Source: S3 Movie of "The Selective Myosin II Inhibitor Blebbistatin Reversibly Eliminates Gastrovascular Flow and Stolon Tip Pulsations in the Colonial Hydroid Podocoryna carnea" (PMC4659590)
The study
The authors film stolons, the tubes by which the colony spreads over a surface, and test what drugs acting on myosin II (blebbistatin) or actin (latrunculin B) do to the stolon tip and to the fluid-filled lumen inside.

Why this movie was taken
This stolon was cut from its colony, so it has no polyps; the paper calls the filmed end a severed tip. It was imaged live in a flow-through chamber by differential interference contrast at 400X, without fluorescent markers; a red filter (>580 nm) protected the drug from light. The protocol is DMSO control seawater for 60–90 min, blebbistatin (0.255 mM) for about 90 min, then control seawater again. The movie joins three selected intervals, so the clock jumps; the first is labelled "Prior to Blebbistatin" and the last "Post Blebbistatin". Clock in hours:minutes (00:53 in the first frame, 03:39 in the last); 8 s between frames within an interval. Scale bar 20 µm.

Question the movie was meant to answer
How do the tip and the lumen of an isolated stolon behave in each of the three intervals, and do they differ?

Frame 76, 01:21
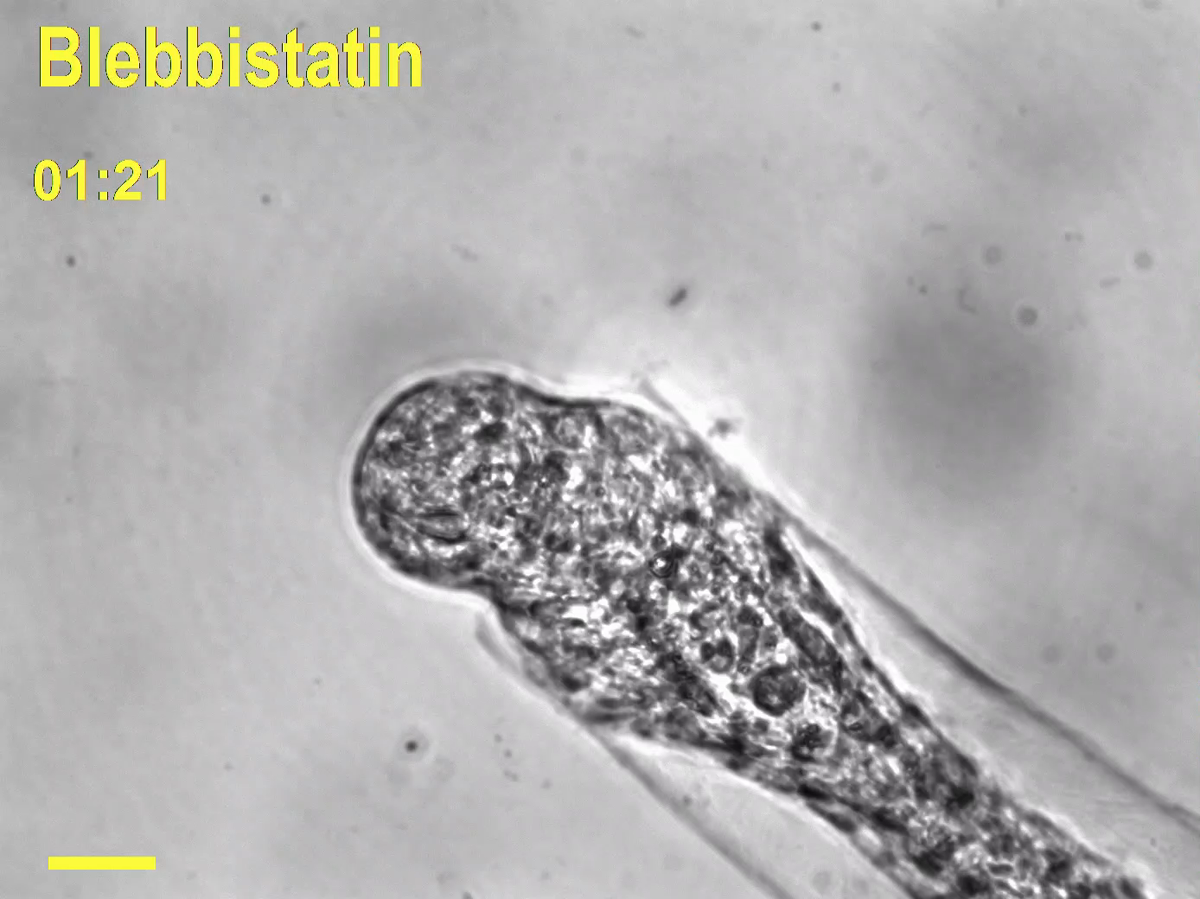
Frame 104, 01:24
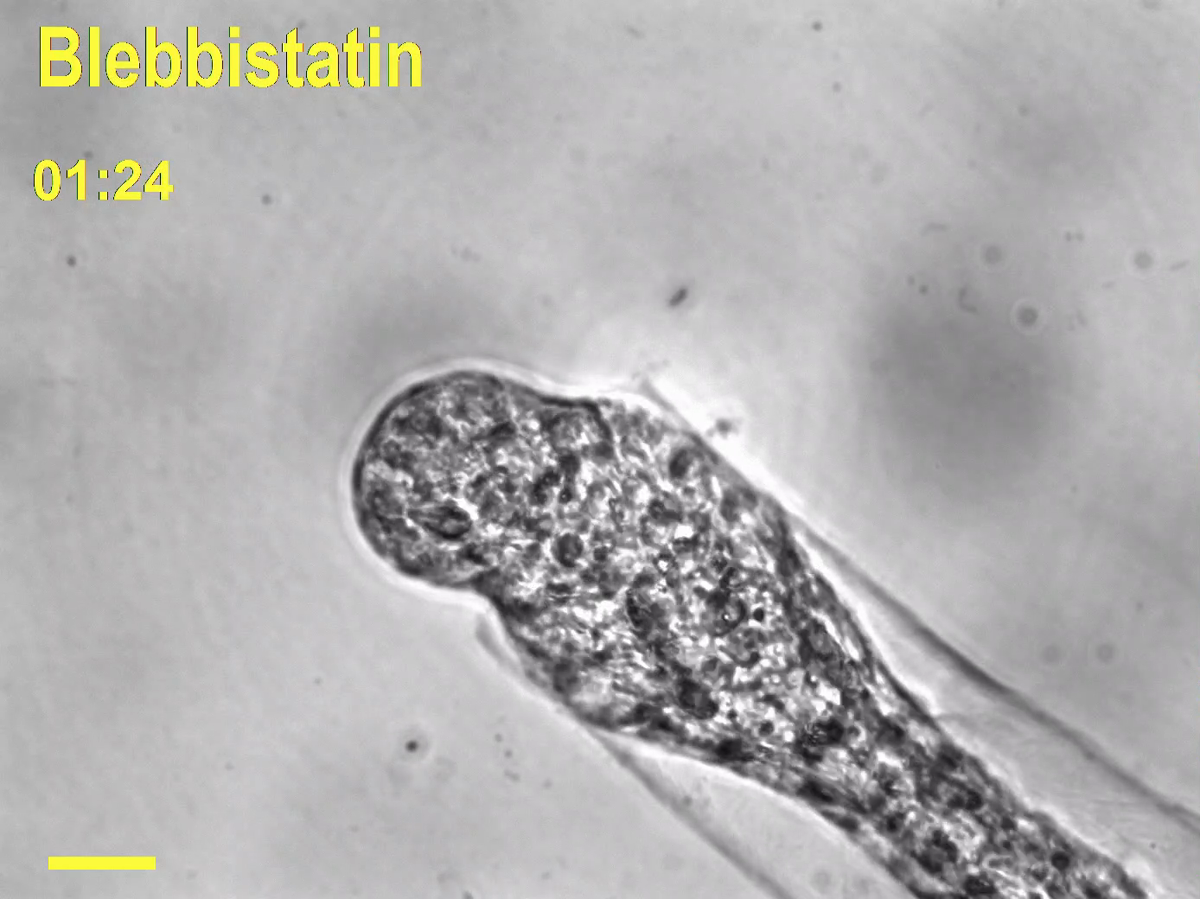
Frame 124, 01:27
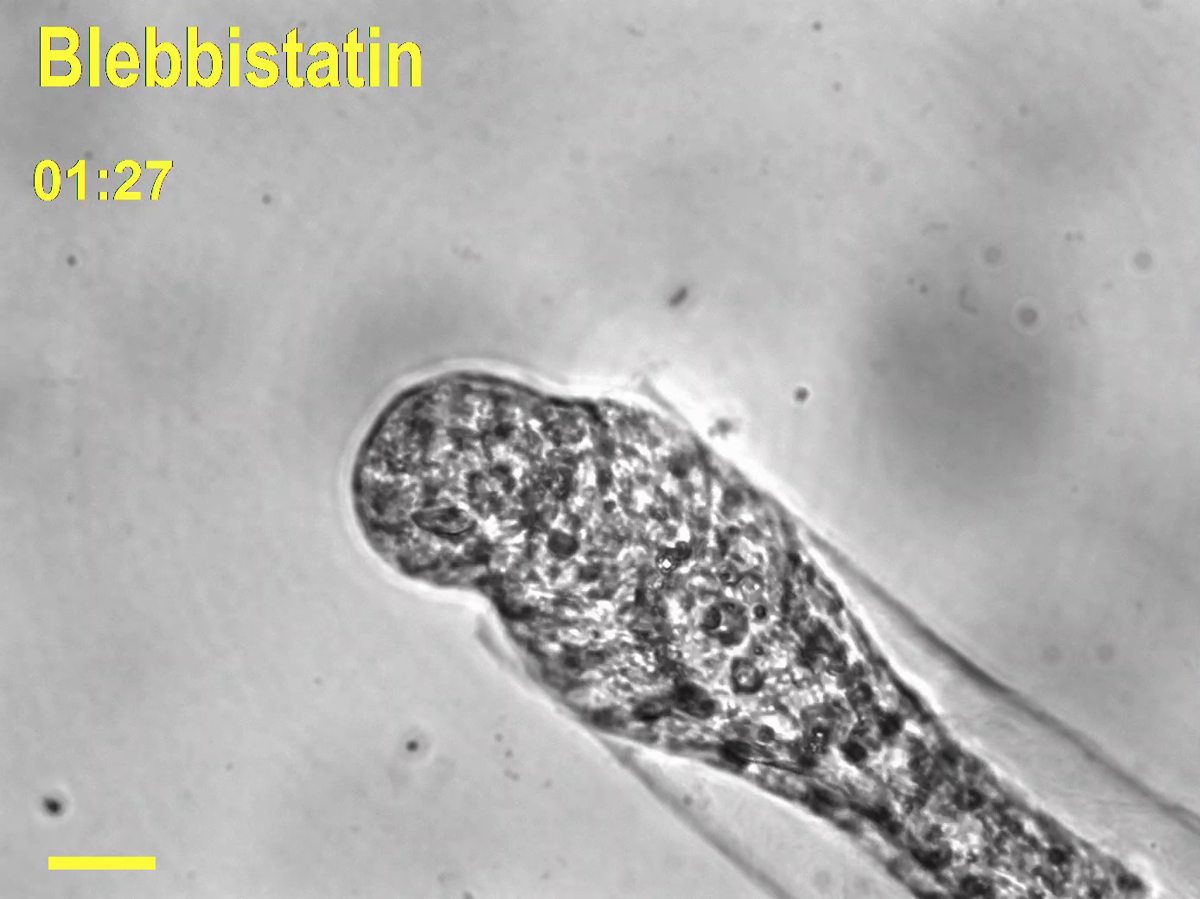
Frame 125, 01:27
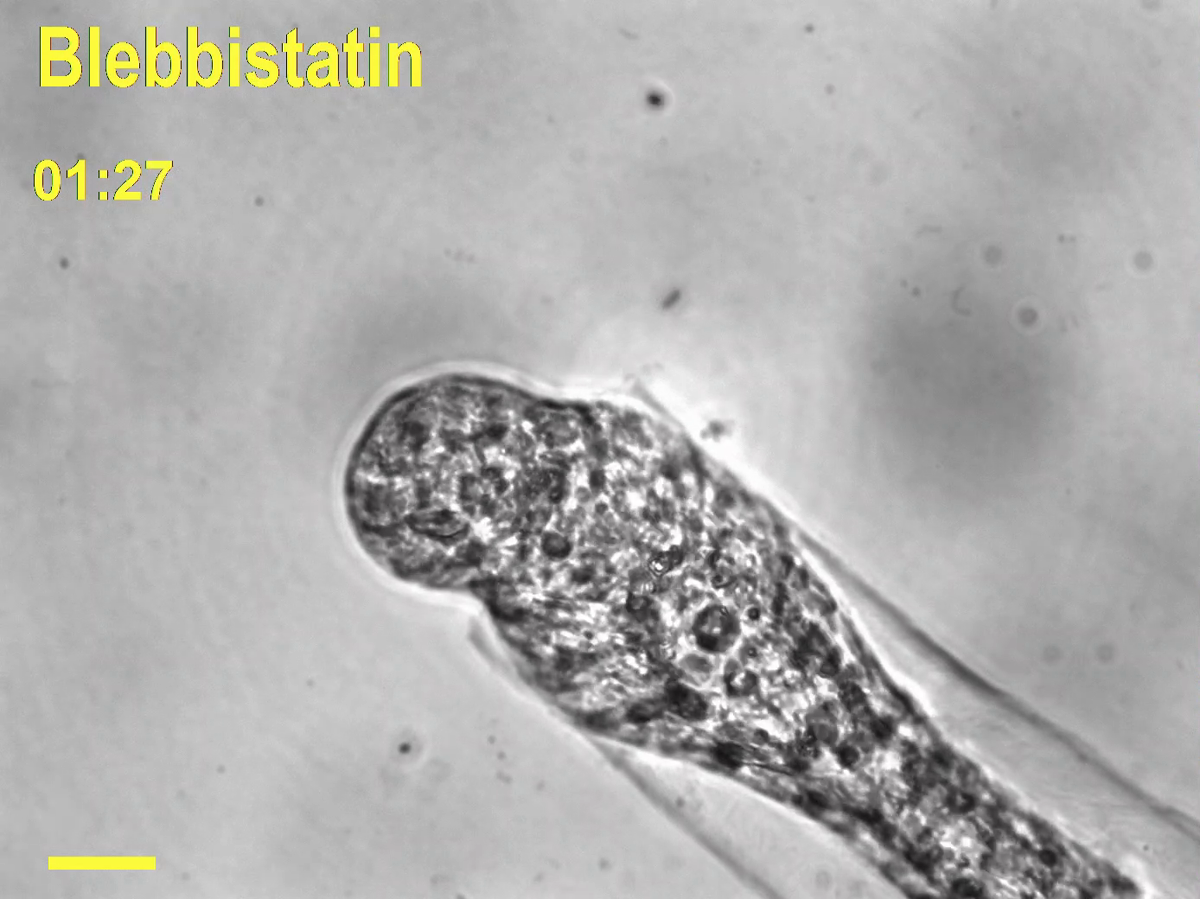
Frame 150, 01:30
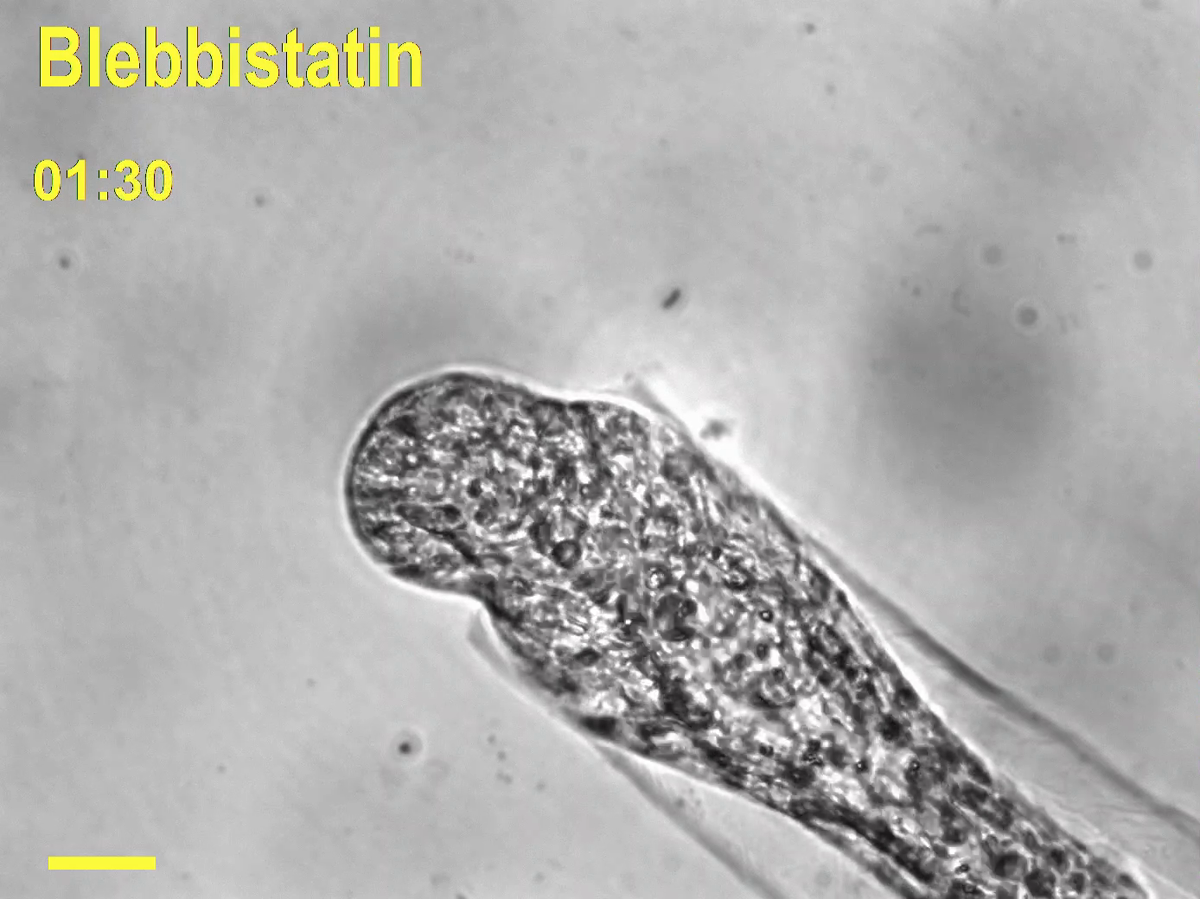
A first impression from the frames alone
Large rounded bodies tumble and shuttle both ways while the tip is arrested. Seen: bodies of 8-9 µm with dark inclusions turn, change neighbours and move about 10-15 µm toward the stalk and back, while the knob front and a dark spot beside them stay put. Known: gastrodermal flagella use dynein, so blebbistatin should spare them. Inference: flagellar stirring may continue inside a lumen that has lost its pulsation, separating mixing from pumping. Weak residual flow from farther back is an alternative, because the stalk still changes width by 2-4 µm.

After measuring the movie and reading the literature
Stolon contents keep moving after pumping is silenced
In one isolated hydroid stolon whose pulsing was stopped by a myosin-blocking drug, cell-sized bodies in a small pocket of the internal canal kept turning and shifting for most of the nine minutes filmed; stirring by flagella of the canal lining would explain it but was not tested.

First, the limits: this is one stolon, the motor was not tested and cannot be at 8 s per frame, and the only other blebbistatin movie does not clearly repeat it.

A hydroid stolon is a blind tube whose contents are pushed back and forth by muscle fibres in its inner lining. The source paper blocks myosin II with blebbistatin and concludes that gastrovascular flow is eliminated. The first reader noticed that large bodies in the neck still tumble and shuttle.

The movement is there. Bodies of 8-9 µm with dark inclusions look different in almost every frame and change neighbours, in a pocket whose surroundings change far less. A correlation map picks out that pocket, about 15 x 10 µm at its core: 0.55 inside, against 0.93 at the tip and 0.98 in the upper wall. Drift is at most 0.4 px per sub-clip. One body moves both ways within 6.4 µm over frames 107-124; another goes 17 µm stalkward over frames 125-141, and a body returns in frames 143-145. Tumbling is judged by eye: a rotation fit helped only some frame pairs and gave inconsistent angles. The dark spot looks fixed but its automatic track failed. Late in the clip the pocket quietens and a second moving patch appears in the stalk.

What drives it? Pocket activity does not follow stalk width (|r| at most 0.11, a weak test), and in frames 76-124 the stalk lumen moves much less than the pocket. That speaks against bulk flow as the sole cause, but this replicate kept occasional contractions, 0.09 per minute, and the long stalkward run may be flow. Stirring by gastrodermal flagella, whose dynein motors blebbistatin should spare, is my best guess at about 45%. Self-moving bodies and movement of lining cells remain possible.

The silenced intact stolon in S2 shows only slow rearrangement, minimum correlation 0.75; latrunculin-treated S4 shows rearranging bodies in retracting, refocused tissue.

The paper does not mention tumbling, cilia or flagella. Its Fig 6E probably contains the trace, a speckled central band between steadier walls. Cilia-driven gastrovascular flow is known in cnidarians and regarded as ancestral. I found no report of stirring that persists in a myosin-blocked stolon, but only open papers were searched, largely by title and abstract.

What remains is a modest qualification: in this stolon the drug stopped regular pumping, not all motion of the contents.

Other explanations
1. Residual bulk flow from rare lumen contractions, about 30% as main driver. For: 0.09 contractions/min, the highest of the isolated stolons; slow widening of the stalk from about 26 to 29 µm; the 17 µm stalkward run and the later stalk patch. Against: movement in the pocket continues at nearly every frame, uncorrelated with width. It probably contributes to translation.

2. Self-moving bodies (motile luminal cells or protists), about 12%. For: cell-sized bodies with inclusions. Against: adjacent bodies of different size move in the same pocket. Not excluded.

3. Movement inside or of gastrodermal cells, about 10%. For: the lumen boundary is not marked, and bodies overlapping in depth can mimic turning. Against: bodies change neighbours and travel up to 17 µm while the wall is nearly still.

4. Focus, drift, vibration, noise, under 3%. Against: drift at most 0.4 px, one confined patch. Brownian rotation of an 8-9 µm sphere in water is about 10 degrees rms in 8 s (physics estimate), too slow for the larger changes.

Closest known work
Nearest, opened: PMC4659590, the source. Same stolon, drug and movie; it reports loss of pulsation and flow and plots the speckled lumen (Fig 6E). Left as new: the description that bodies keep moving locally in this one silenced stolon.
PMC4582120 (opened at passages): cilia-driven gastrovascular flow is ancestral in cnidarians, myoepithelial flow derived, as in colonial hydroids (cites Harmata 2013, not opened). Makes a ciliary remnant plausible; does not show one.
PMC3743812 (opened at passages): Podocoryna axial muscle, bidirectional flow; proposes the blebbistatin test; no stirring in passages read.
PMC4567339 (opened at passages): particulates carried and temporarily lodged in Podocoryna stolons; no flagellar stirring in passages read.
Not opened, search openings only: PMC13319206 (ciliary flow in gastrovascular cavities of black corals); PMC13128679 (cilia versus peristalsis, mouse oviduct).

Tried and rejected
Automatic neck width saturated (constant 48.0 or 38.1 µm), so width at the pocket itself was not tested; positions farther back were used. The body detector jumped between bodies, hand centres used. Rotation angles inconsistent, no rate claimed. Dark-spot track failed. S4 not accepted as a repeat (retraction, refocusing); S2 negative. Pre-drug tumbling could not be separated from whole-tissue movement. Flagellar motor could not be tested at 8 s per frame.

